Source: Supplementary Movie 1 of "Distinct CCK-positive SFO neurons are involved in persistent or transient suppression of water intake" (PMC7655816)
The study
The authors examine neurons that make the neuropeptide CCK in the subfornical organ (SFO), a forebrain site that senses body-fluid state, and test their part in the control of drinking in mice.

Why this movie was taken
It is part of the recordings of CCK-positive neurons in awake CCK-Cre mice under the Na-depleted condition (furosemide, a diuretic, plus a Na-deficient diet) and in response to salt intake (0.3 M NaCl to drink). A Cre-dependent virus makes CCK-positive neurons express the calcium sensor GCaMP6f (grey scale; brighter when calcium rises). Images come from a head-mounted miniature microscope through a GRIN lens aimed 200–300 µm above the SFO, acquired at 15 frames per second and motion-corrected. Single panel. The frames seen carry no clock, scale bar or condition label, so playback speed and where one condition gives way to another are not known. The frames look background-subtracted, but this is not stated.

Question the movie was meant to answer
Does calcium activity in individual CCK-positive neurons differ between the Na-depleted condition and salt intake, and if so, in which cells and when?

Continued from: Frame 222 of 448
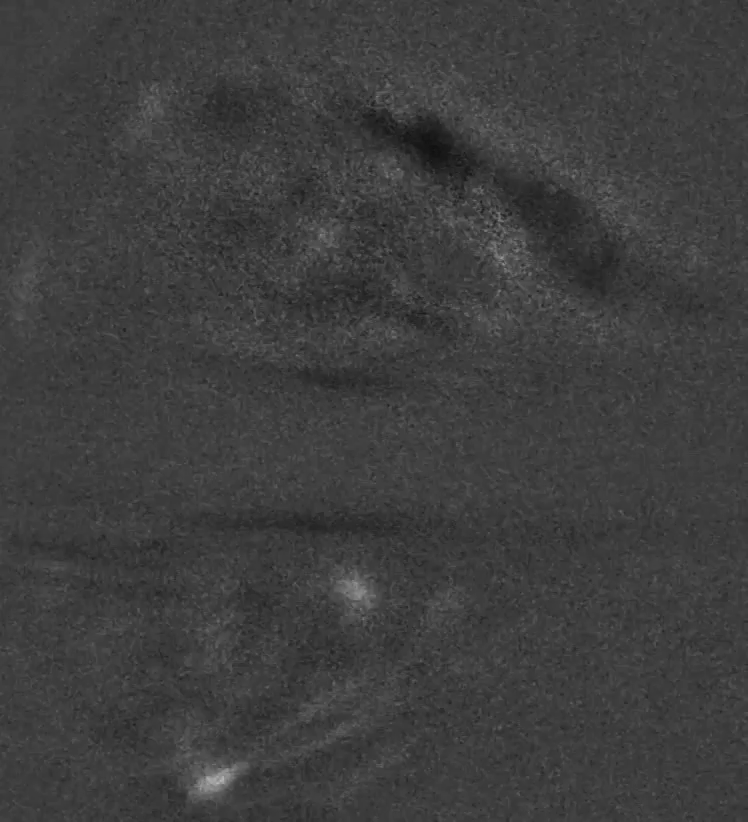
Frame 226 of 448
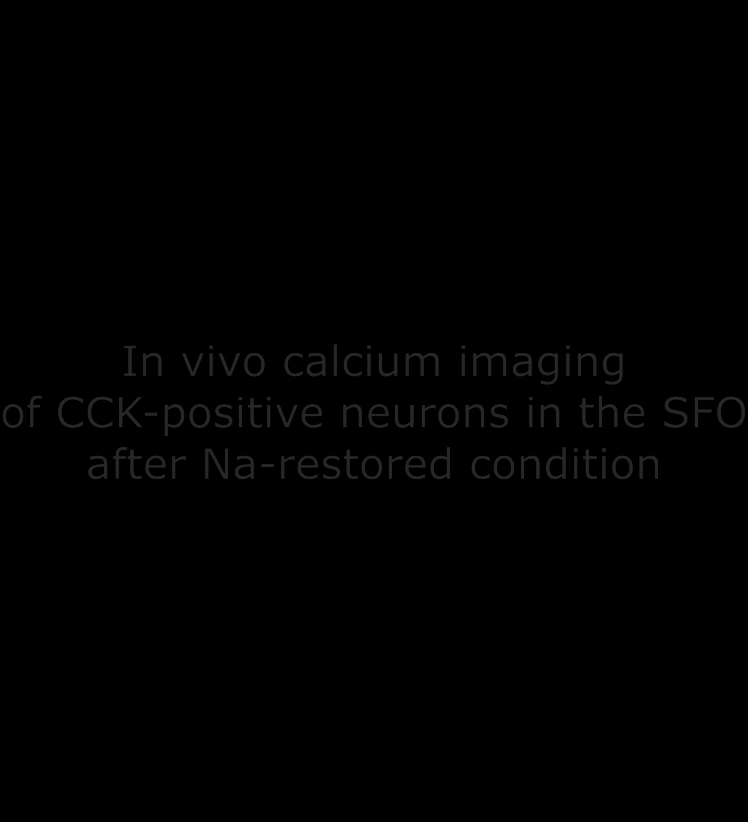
The animal's sodium state now changes between recordings: a title card announces calcium imaging of CCK-positive neurons "after Na-restored condition", closing the recording that was titled as Na-depleted. The card does not say that the same cells follow, so that must be judged from the arrangement of row, band and lower group. The blank field is an edit, not silenced neurons; the lower soma and the elongated body were still bright when last seen, and their decay is lost.

The depleted state thus showed bursts passing among cells and small groups, not one steady population-wide rise, and the row had already gone quiet before the cut. If sodium shortage sustains this firing, replacing it with 0.3 M NaCl should make bursts rarer or smaller. Cells driven by something else should continue. Angiotensin II alone is a doubtful messenger, because it rises similarly in water deprivation, when the CCK signal is thought to be absent [PMC10937250]. The interval since salt intake is not given, so a fast response to drinking cannot yet be told from slower recovery of body sodium.

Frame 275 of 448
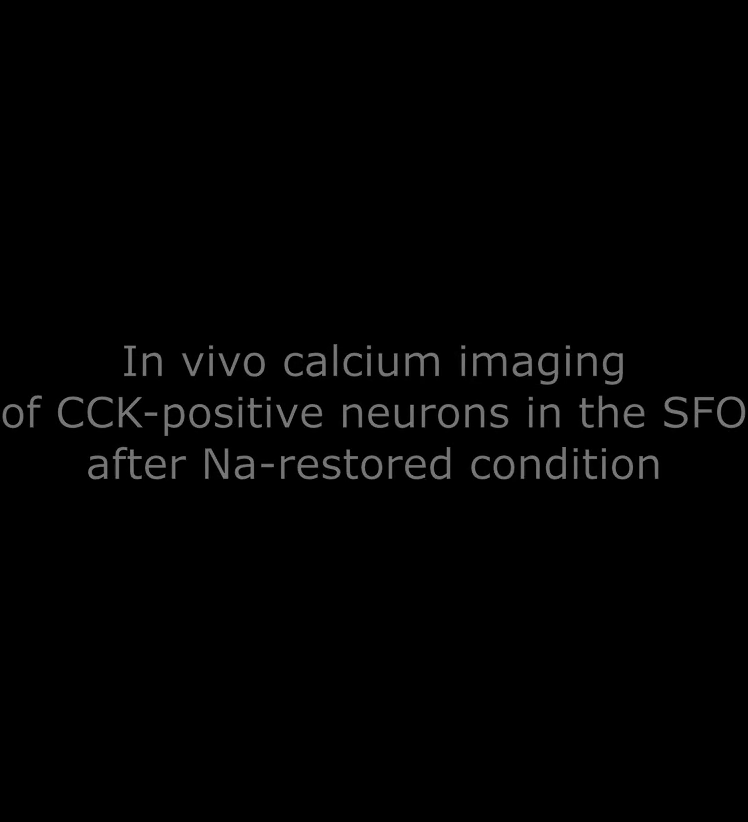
The CCK neurons cannot be followed here: only the title card is on screen, so their activity between the sodium-depleted and sodium-restored recordings remains unknown. How long the animal drank salt, and how long ago, is hidden in the same gap.

Whether the same somata return matters because the depleted-state bursts moved between cells. If sodium shortage drives them, the same somata should be present but fire less often or more weakly. A quiet field without recognisable landmarks could equally reflect a different focal plane, and a short recording might simply fall between bursts, as the row did late in the depleted one.

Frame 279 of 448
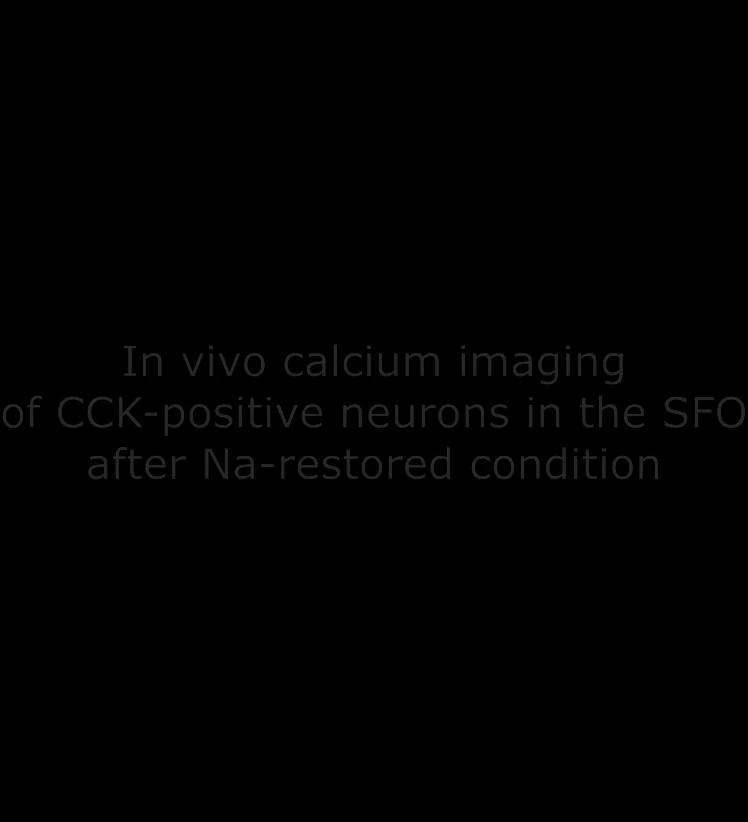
The CCK neurons remain out of view while the "after Na-restored condition" card fades out, so this interval gives no evidence about their firing. The dimming is an edit, not calcium being cleared.

When the tissue returns, any difference will need careful reading. Drinking 0.3 M NaCl replaces sodium and some fluid, but it is saltier than plasma. A change in these neurons could therefore reflect falling angiotensin II, rising blood sodium, or signals from the mouth and gut, and this comparison alone probably cannot separate them. The depleted recording ended with cells still bright, so the restored one is best judged by how often each soma bursts over its whole length, not by how bright the first images are.

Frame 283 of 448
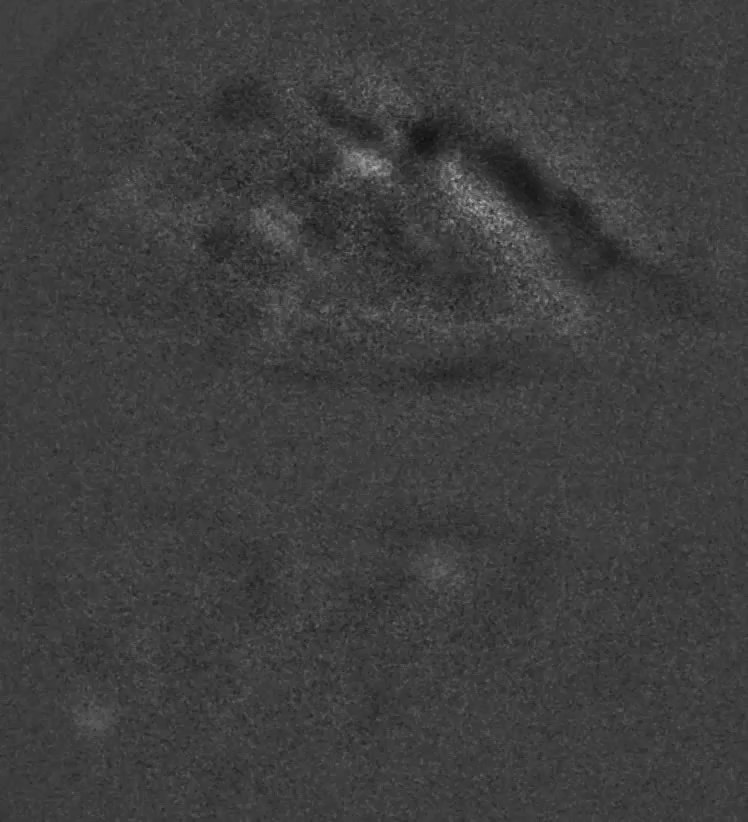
After sodium restoration, the CCK neurons appear mostly quiet in this first view: no soma reaches the saturated brightness seen during depletion. The field is probably the same, because a dark diagonal track lies where the depleted-state row was. That makes it likely, though not certain, that many of the same cells are in view.

A compact patch near the near end of the row and two faint, rounded spots far below it may be somata with modestly raised calcium. The dark track and the broad, grainy band beside it are the reverse of the depleted picture, where a bright row had dark flanks. This is what a baseline shared by both recordings would leave: the row now sits below its average, and the pale band is only the counterpart of those flanks. Neither strip shows firing or active inhibition.

Low calcium would fit loss of a sodium-shortage drive, but a pause between bursts fits equally well, since the row had also fallen silent late in depletion. Whether these somata burst later will decide.

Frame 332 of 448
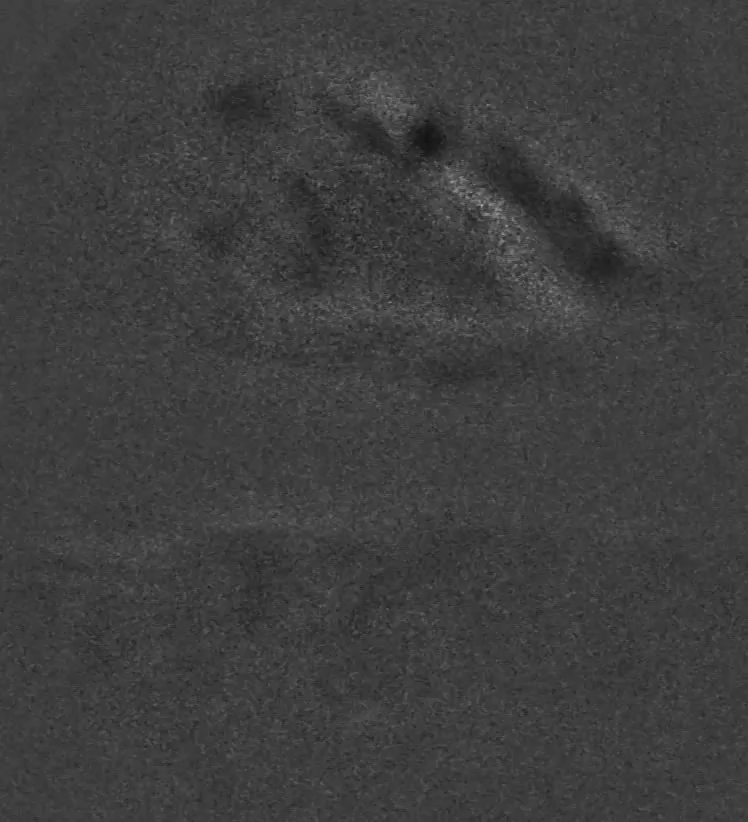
After sodium restoration, the CCK neurons of the row stay quiet across this whole interval, as expected if repletion removed a drive for their bursts. The faint near-end patches vanish early and no soma replaces them, so the calcium that made them bright is probably cleared without renewed firing.

One lower neuron is the exception: a compact soma with an attached strand gives a small rise, then a larger one that peaks within about five frames, shrinks and fades over some twenty more, the course of a calcium transient. It lies at or just beside the spot and strand that appeared faintly early in the depleted recording, and it now becomes clearly brighter than that spot did. So the sensor still reports activity, and restored sodium has not quietened every CCK cell; this one may even respond more, perhaps to salt, fluid or behaviour.

The grainy band beside the dark track only wavers, unlike a cell, as expected of a subtraction effect. Brief thin streaks could be neurites, but may be vessel edges or tissue movement. Focus may also differ from the depleted recording, so the contrast remains suggestive.

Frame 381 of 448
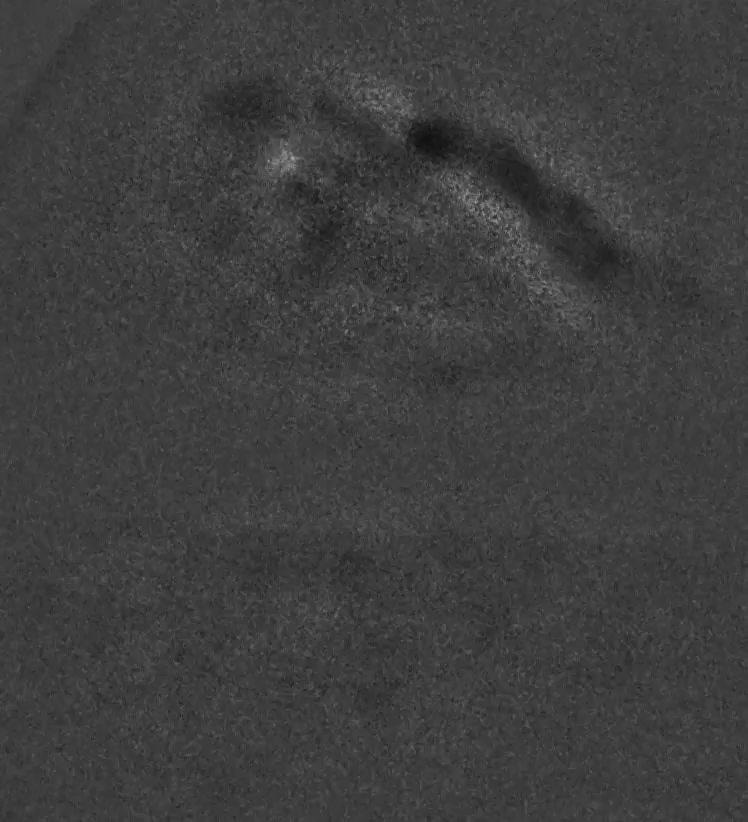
After sodium restoration, scattered CCK neurons in the lower field still fire, but the row that dominated the depleted recording stays silent. Two lower cells brighten together from background and peak within a few frames. The compact one then shrinks and dims over a much longer period, as expected for a short burst followed by calcium clearance, while its partner blurs and fades. The partner lies where the persistent lower cell was during depletion and now reaches only about a third of that rise, whereas the compact one exceeds anything seen at its position then. Restoration therefore does not change all lower cells alike. Their joint onset could reflect a shared input that does not need sodium shortage.

As they dim, faint patches appear together in the upper field, near the row's near end, below the row and beyond its far tip, then mostly vanish. The grainy band bends in the same step and straight streaks come and go below, so tissue movement probably explains part of this.

At the end, a small rounded spot emerges abruptly near the near end while the streaks are weakening, making one weakly active soma plausible. A focus difference could still hide the row's cells.

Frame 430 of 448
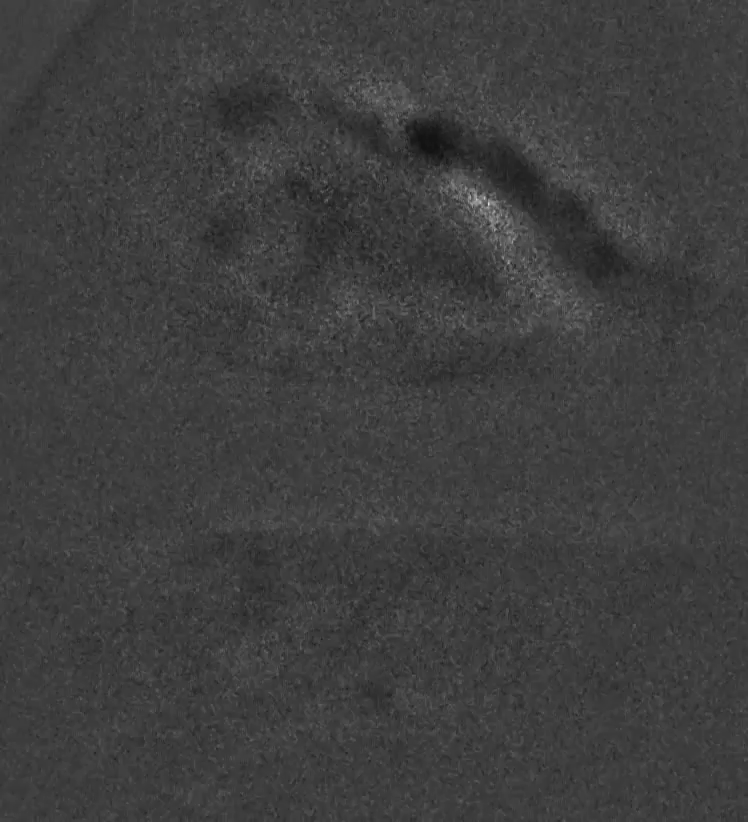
The CCK neurons of the row remain silent to the end of this interval, so the restored recording has now passed without one burst like those that repeatedly filled the row during depletion. A pause between bursts is therefore less likely, and loss of a sodium-shortage drive more so. The dark track keeps a fixed, beaded outline that matches the row's somata, left below a subtracted baseline that included their active periods. That means calcium lower than during depletion, not necessarily inhibition.

The spot near the near end stays rounded briefly, then fades gradually into a diffuse patch, as a small calcium transient would. This keeps a weakly active soma plausible there. Below the row, a curved streak brightens, fades, returns farther along the same arc, then breaks into short pieces and disappears. No rounded soma forms, and a straight line lower down flickers over the same period, so tissue movement or a vessel edge is likelier than a firing neurite. Lower-field patches stay too faint and brief to call calcium events. The salt's direct effect still cannot be separated from slower recovery.

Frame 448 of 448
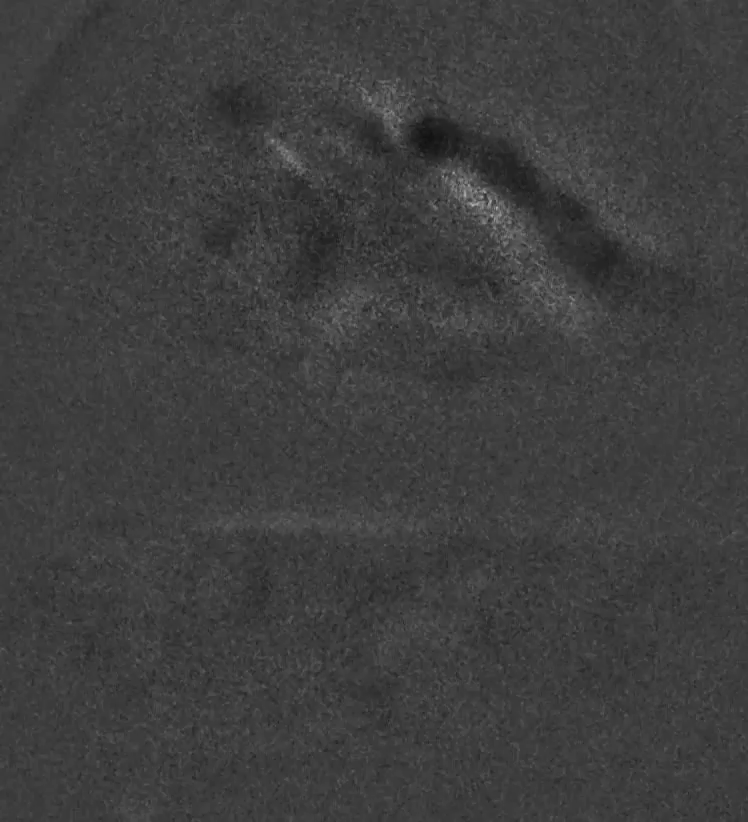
The row's CCK neurons stay quiet through the end of the sodium-restored recording, while a weak, diffuse signal comes and goes below them. That patch emerges within a few frames, peaks, then fades more gradually almost to background. A modest calcium transient in a deeper or out-of-focus neuron would follow this course. However, it never sharpens into a soma, and streaks beside the lower field rise and fade with it, so tissue movement could produce some or all of it. A thin streak appears near the near end only at the close, too late to interpret.

Across the movie, repeated strong bursts in the row accompany sodium depletion, and none follows restoration, while a few lower cells fire in both. This fits row neurons driven by sodium shortage, with others driven independently. The row had already fallen silent in the last part of the depleted recording, though, so some of the contrast could be chance timing. Angiotensin II alone is an unlikely signal, as it also rises in water deprivation, when the CCK signal is thought to be absent [PMC10937250]. Salt intake also restores fluid, so neither the signal nor the timing of the quieting can be resolved here.

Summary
The subfornical organ has no blood-brain barrier and senses circulating sodium and angiotensin II. Other work proposes that CCK neurons here excite GABAergic interneurons that restrain water drinking during sodium depletion [PMC10937250]. GCaMP6f reports calcium, an indirect sign of firing, in these neurons.

A card "under Na-depleted condition" opens the movie. In the first recording (frames 61–222), strong calcium rises passed among cells. The head soma of an oblique row was saturated around frames 89–130, then declined. Other cells in the row surged around frames 124–148 and decayed by about 190. Lower-field neurons brightened on separate schedules, the last with a discrete burst peaking at 207.

A second transition, with the card "after Na-restored condition", occupies frames 223–282. From 283 to 448 the row stayed quiet, while a few lower cells gave isolated transients. This fits row neurons driven by sodium shortage, with calcium falling once that drive is removed. The path from salt intake to quieting is not visible.

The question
The movie answers partly. Row neurons burst repeatedly before the card (61, 83, 134, 148) and none does afterwards. The two recordings are about equally long (162 and 166 frames), so unequal sampling does not explain this. The dark track after restoration mirrors the earlier bright row, so field and baseline are shared; it means calcium lower than during depletion, not inhibition. Lower cells differ: one active in depletion fired again at about a third of its earlier rise (341), while another at that moment, and one with a strand (294), became brighter than anything seen at their positions before.

The row was already quiet from about frame 187, before the card, and nearly as dim as after it. The card therefore does not mark when the row fell silent, and part of the contrast could be chance timing. Drinking itself is not shown. One field, a lens edge and streaks that reverse between recordings, suggesting a small shift, and fluid replaced together with sodium also limit the comparison.

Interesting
First, depleted neurons took turns, yet several row cells sometimes rose almost together (137, 147). A shared input could be gating a locally connected group. I am moderately sure of the staggering, less of the synchrony, because light blurs between neighbours and focus may jump. Two-photon imaging with motion controls and synaptic blockers would test this.

Second, the head soma stayed saturated for about 40 frames, whereas single lower cells rose and fell within about 20–30. This could mean tonic and transient CCK subtypes, or one type with different drives. I am fairly sure of the durations but not of the cause. Longer recordings, followed by slice electrophysiology and transcript profiling of the same cells, could decide.

Third, lower-field transients persisted after restoration (294, 341), perhaps from neurons answering something other than sodium shortage. In the paper's companion movie, a group of CCK neurons in another field brightens together as the mouse reaches a water spout, so differently driven CCK cells do exist. My confidence that these lower cells belong to such a group is low, because no behaviour is shown here. Angiotensin II alone is a doubtful drive for the row, since it also rises in water deprivation, when the CCK signal is thought to be absent [PMC10937250]. Tracking these cells through water, salt and angiotensin-receptor blocker trials would test both ideas.

